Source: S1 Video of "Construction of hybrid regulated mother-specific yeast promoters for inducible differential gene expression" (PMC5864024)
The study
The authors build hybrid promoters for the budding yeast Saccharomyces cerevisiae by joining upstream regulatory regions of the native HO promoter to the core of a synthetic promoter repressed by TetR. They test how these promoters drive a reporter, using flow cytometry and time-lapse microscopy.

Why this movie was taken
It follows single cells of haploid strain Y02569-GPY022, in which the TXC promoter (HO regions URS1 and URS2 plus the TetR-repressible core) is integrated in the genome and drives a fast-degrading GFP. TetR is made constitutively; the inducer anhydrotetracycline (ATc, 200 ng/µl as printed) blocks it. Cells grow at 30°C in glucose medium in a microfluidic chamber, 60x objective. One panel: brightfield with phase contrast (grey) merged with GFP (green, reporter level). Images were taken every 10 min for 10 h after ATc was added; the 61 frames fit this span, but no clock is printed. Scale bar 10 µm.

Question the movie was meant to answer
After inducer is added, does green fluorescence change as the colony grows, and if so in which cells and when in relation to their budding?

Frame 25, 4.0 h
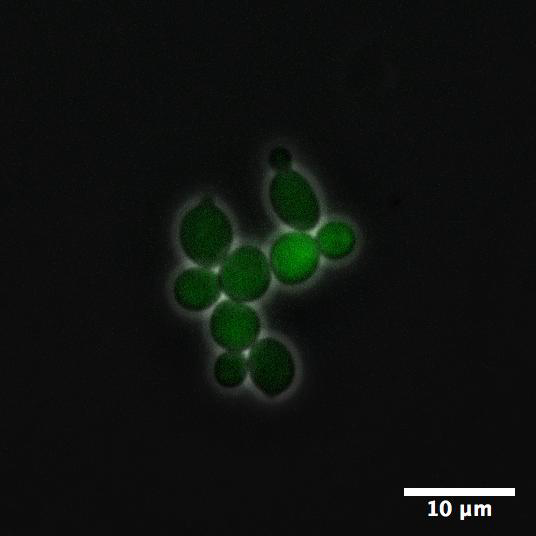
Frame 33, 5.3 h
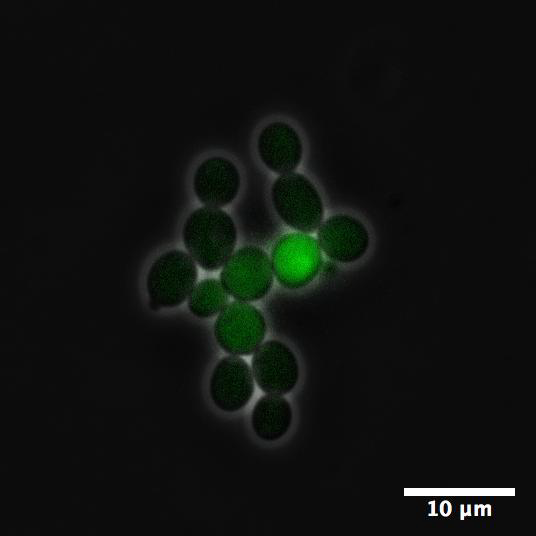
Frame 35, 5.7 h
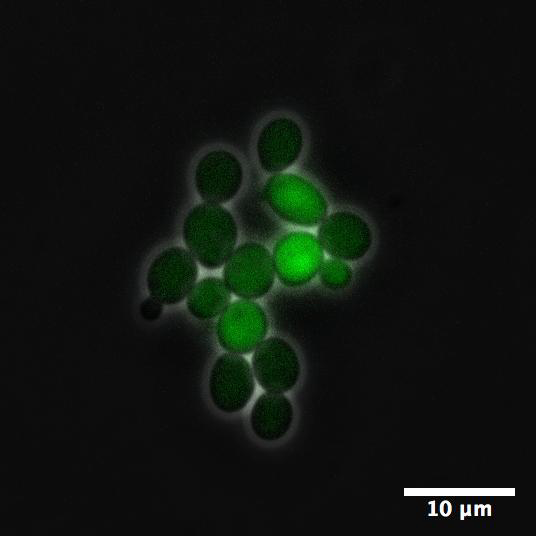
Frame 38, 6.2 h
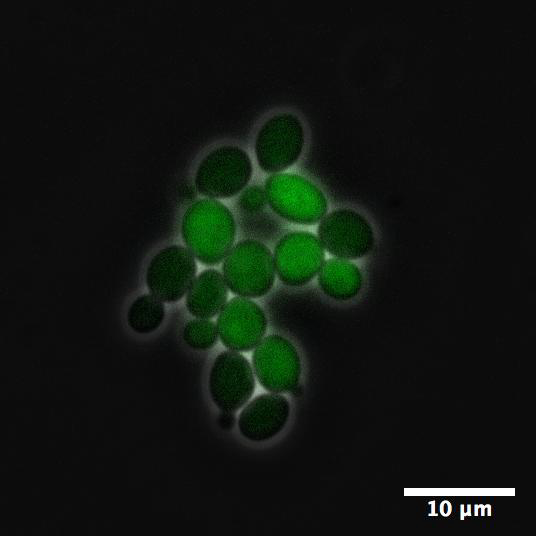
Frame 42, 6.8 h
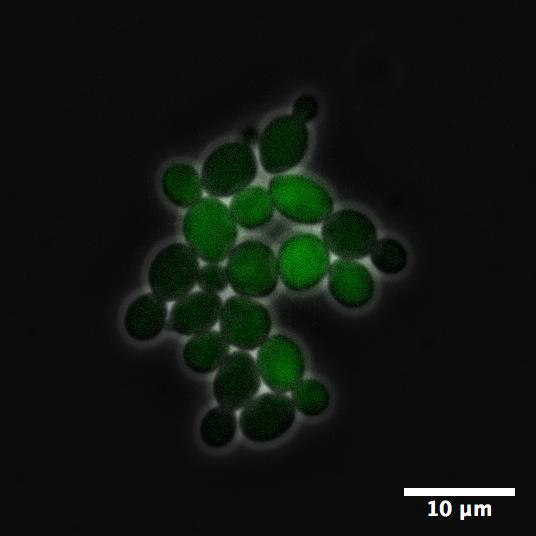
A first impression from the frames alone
Newborn daughters put their first bud on the side away from the mother, although the strain is described as haploid. Frames: in about eight trackable newborns the first bud appears on the half of the cell facing away from the mother. It is clearest at the tip of the elongated first daughter of the upper founder (3.7-4.0 h); the middle and lower founders' daughters are more oblique. The founders place successive buds close to earlier ones. Established knowledge: haploids normally bud axially, so a daughter's first bud should arise beside its birth site, while a distal first bud is typical of bipolar a/alpha diploids. Inference: the strain may have an axial-landmark defect (BUD3, BUD4, AXL1 or AXL2 pathway), since true a/alpha diploidy should repress the HO regions that appear active here. Crowding at the birth pole is another possibility. The pattern would also place older, firing mothers in the centre and silent newborns at the rim, so position and age are confounded. The notes do not mention it.

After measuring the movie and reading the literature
Daughters bud away from mother: BUD4 was deleted
In this movie 14 of 14 measured newborn yeast cells put their first bud on the half facing away from their mother, as expected because the purchased parent strain is listed as lacking YJR092W (BUD4), a gene haploid yeast use to bud next to their birth site.

No strain with intact BUD4 was filmed and birth scars cannot be seen, so the cause below rests on the stated genotype, not on a test.

Haploid yeast normally bud next to the last division site, so a newborn's first bud should arise beside its birth site. Here it does not. Cells were segmented and tracked and parentage taken from the authors' numbered frames and trees. In 14 of 14 newborns the first bud lay on the half facing away from the mother, at 119-174 degrees, 13 of them at 120 or more. Buds near the mother are missing more than a random planar pattern would give (P about 1e-4 or less for the smallest angle). The angles are not shown to be focused on the far pole: the median test fails (P 0.09-0.16), and three cells are oblique by nearest-edge measurement.

Rotation is unlikely but not excluded. The daughter-to-mother direction stayed within 13 degrees in the eight cells measured, yet in three of them the mother-facing point was well off the cell's long axis, and one had lost contact with its mother. The same method reports short distances where they exist, such as second buds 40-55 degrees from a daughter's first (n=3). Founders' successive buds, 14-73 degrees apart, fit either pattern. In S2 Video, from a sister strain, two of three newborns were clearly distal and one was side-on.

The reader suspected an axial-landmark defect and listed BUD4. The Methods list the parent, Y02569, as MATa BY4741 with YJR092w::kanMX4, and YJR092W is BUD4. Bud4 belongs to the axial landmark, and without it Axl2-Bud3 association is almost lost. Haploids lacking Bud3 bud mainly bipolar, and bipolar cells usually put the first bud at the far pole. That bud4 haploids do likewise is established knowledge; the primary paper could not be opened.

Crowding is the main rival. Three of three first daughters of the founders had free surface beside the neck and still budded at 130-161 degrees, but no uncrowded control exists. Diploidy conflicts with the stated genotype and with the active HO-derived promoter; ploidy was not measured.

In this one colony older cells lie nearer the centre (age-radius -0.54 to -0.70) and are brighter, so brightness follows position (-0.55 to -0.75). Whether loss of BUD4 strengthens this is untested. The authors' cell-by-cell heat maps do not depend on position. The finding is real and ordinary: the expected phenotype of a gene listed as deleted in the purchased strain, not mentioned in the passages read.

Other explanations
1. Crowding or steric block at the birth pole: about 6% as the main cause, plausible as a contributor to exact angles. For: the mother occupies that side, outward space is free, and some buds are only oblique. Against: the three founders' first daughters (3 of 3, by eye) had open flanks next to the neck and still budded at 130-161 degrees. One cell, 17, budded into an interior gap at 125. No uncrowded control was available.
2. Cells are diploid or a/alpha: about 1-2%. For: a/alpha cells bud bipolar. Against: stated haploid MATa, and the HO-derived promoter is active with age, which a/alpha cells should repress (established knowledge). Ploidy and mating type were not measured.
3. Axial budding followed or preceded by cell rotation: about 2%. For: scars unseen; mother-facing point 46-76 degrees off the long axis in three cells; detached references in cells 7, 13 and 19. Against: pair directions stable within 13 degrees in eight of eight measured cells, and rotation would have to turn all 14 the same way.
4. Missed buds near the mother: about 1%. Against: parentage agrees with the authors' trees for the cells used, and the method does find closely spaced buds.

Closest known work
Nearest opened: PMC3050797, haploid bud3Δ buds 61% bipolar by scar staining, with Bud4 in the same landmark. Same kind of defect; differs in gene (its table is for bud3, not bud4) and in read-out.
- PMC3485267 (opened): defines both patterns, lists Bud4 in the axial marker, and scores daughters' first-bud position; its mutants are diploid.
- PMC10617600 (opened): bud4Δ almost abolishes Axl2-Bud3 association. Mechanism only.
- PMC9175976 (opened): Bud3 and Bud4 promote axial budding in haploids.
- PMC5697893 (opened): colony model by budding pattern; old cells in the core, young at the edge. Simulation.
- PMC9609600 (opened): lists BUD4 among genes specifically required for axial budding; concerns overexpression.
- PMC2800846 (opened): BUD4 = YJR092W.
- PMC2120863 (Sanders and Herskowitz 1996, BUD4 required for axial budding): not openable; title only.
What is left as new: only that this particular movie's strain shows the known phenotype, which the passages read do not mention.

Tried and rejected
- Halo threshold segmentation merged cells; replaced by a distance-transform watershed.
- Automated tracking of S2 Video broke at the stage shift between frames 28 and 29; five cells were measured from hand-picked coordinates and other newborns were not scored. Two of these buds were already large when measured (areas 614 and 332 px).
- The largest S2 founder was split by segmentation in one test frame; it is the mother in pair 14/95.
- The median-angle test was not significant and is not used as evidence.
- Founders' bud sequence was considered as evidence for bipolarity and dropped, since 14-73 degrees fits either pattern.
- No open copy of the primary BUD4 paper, and no other paper found using Y02569.

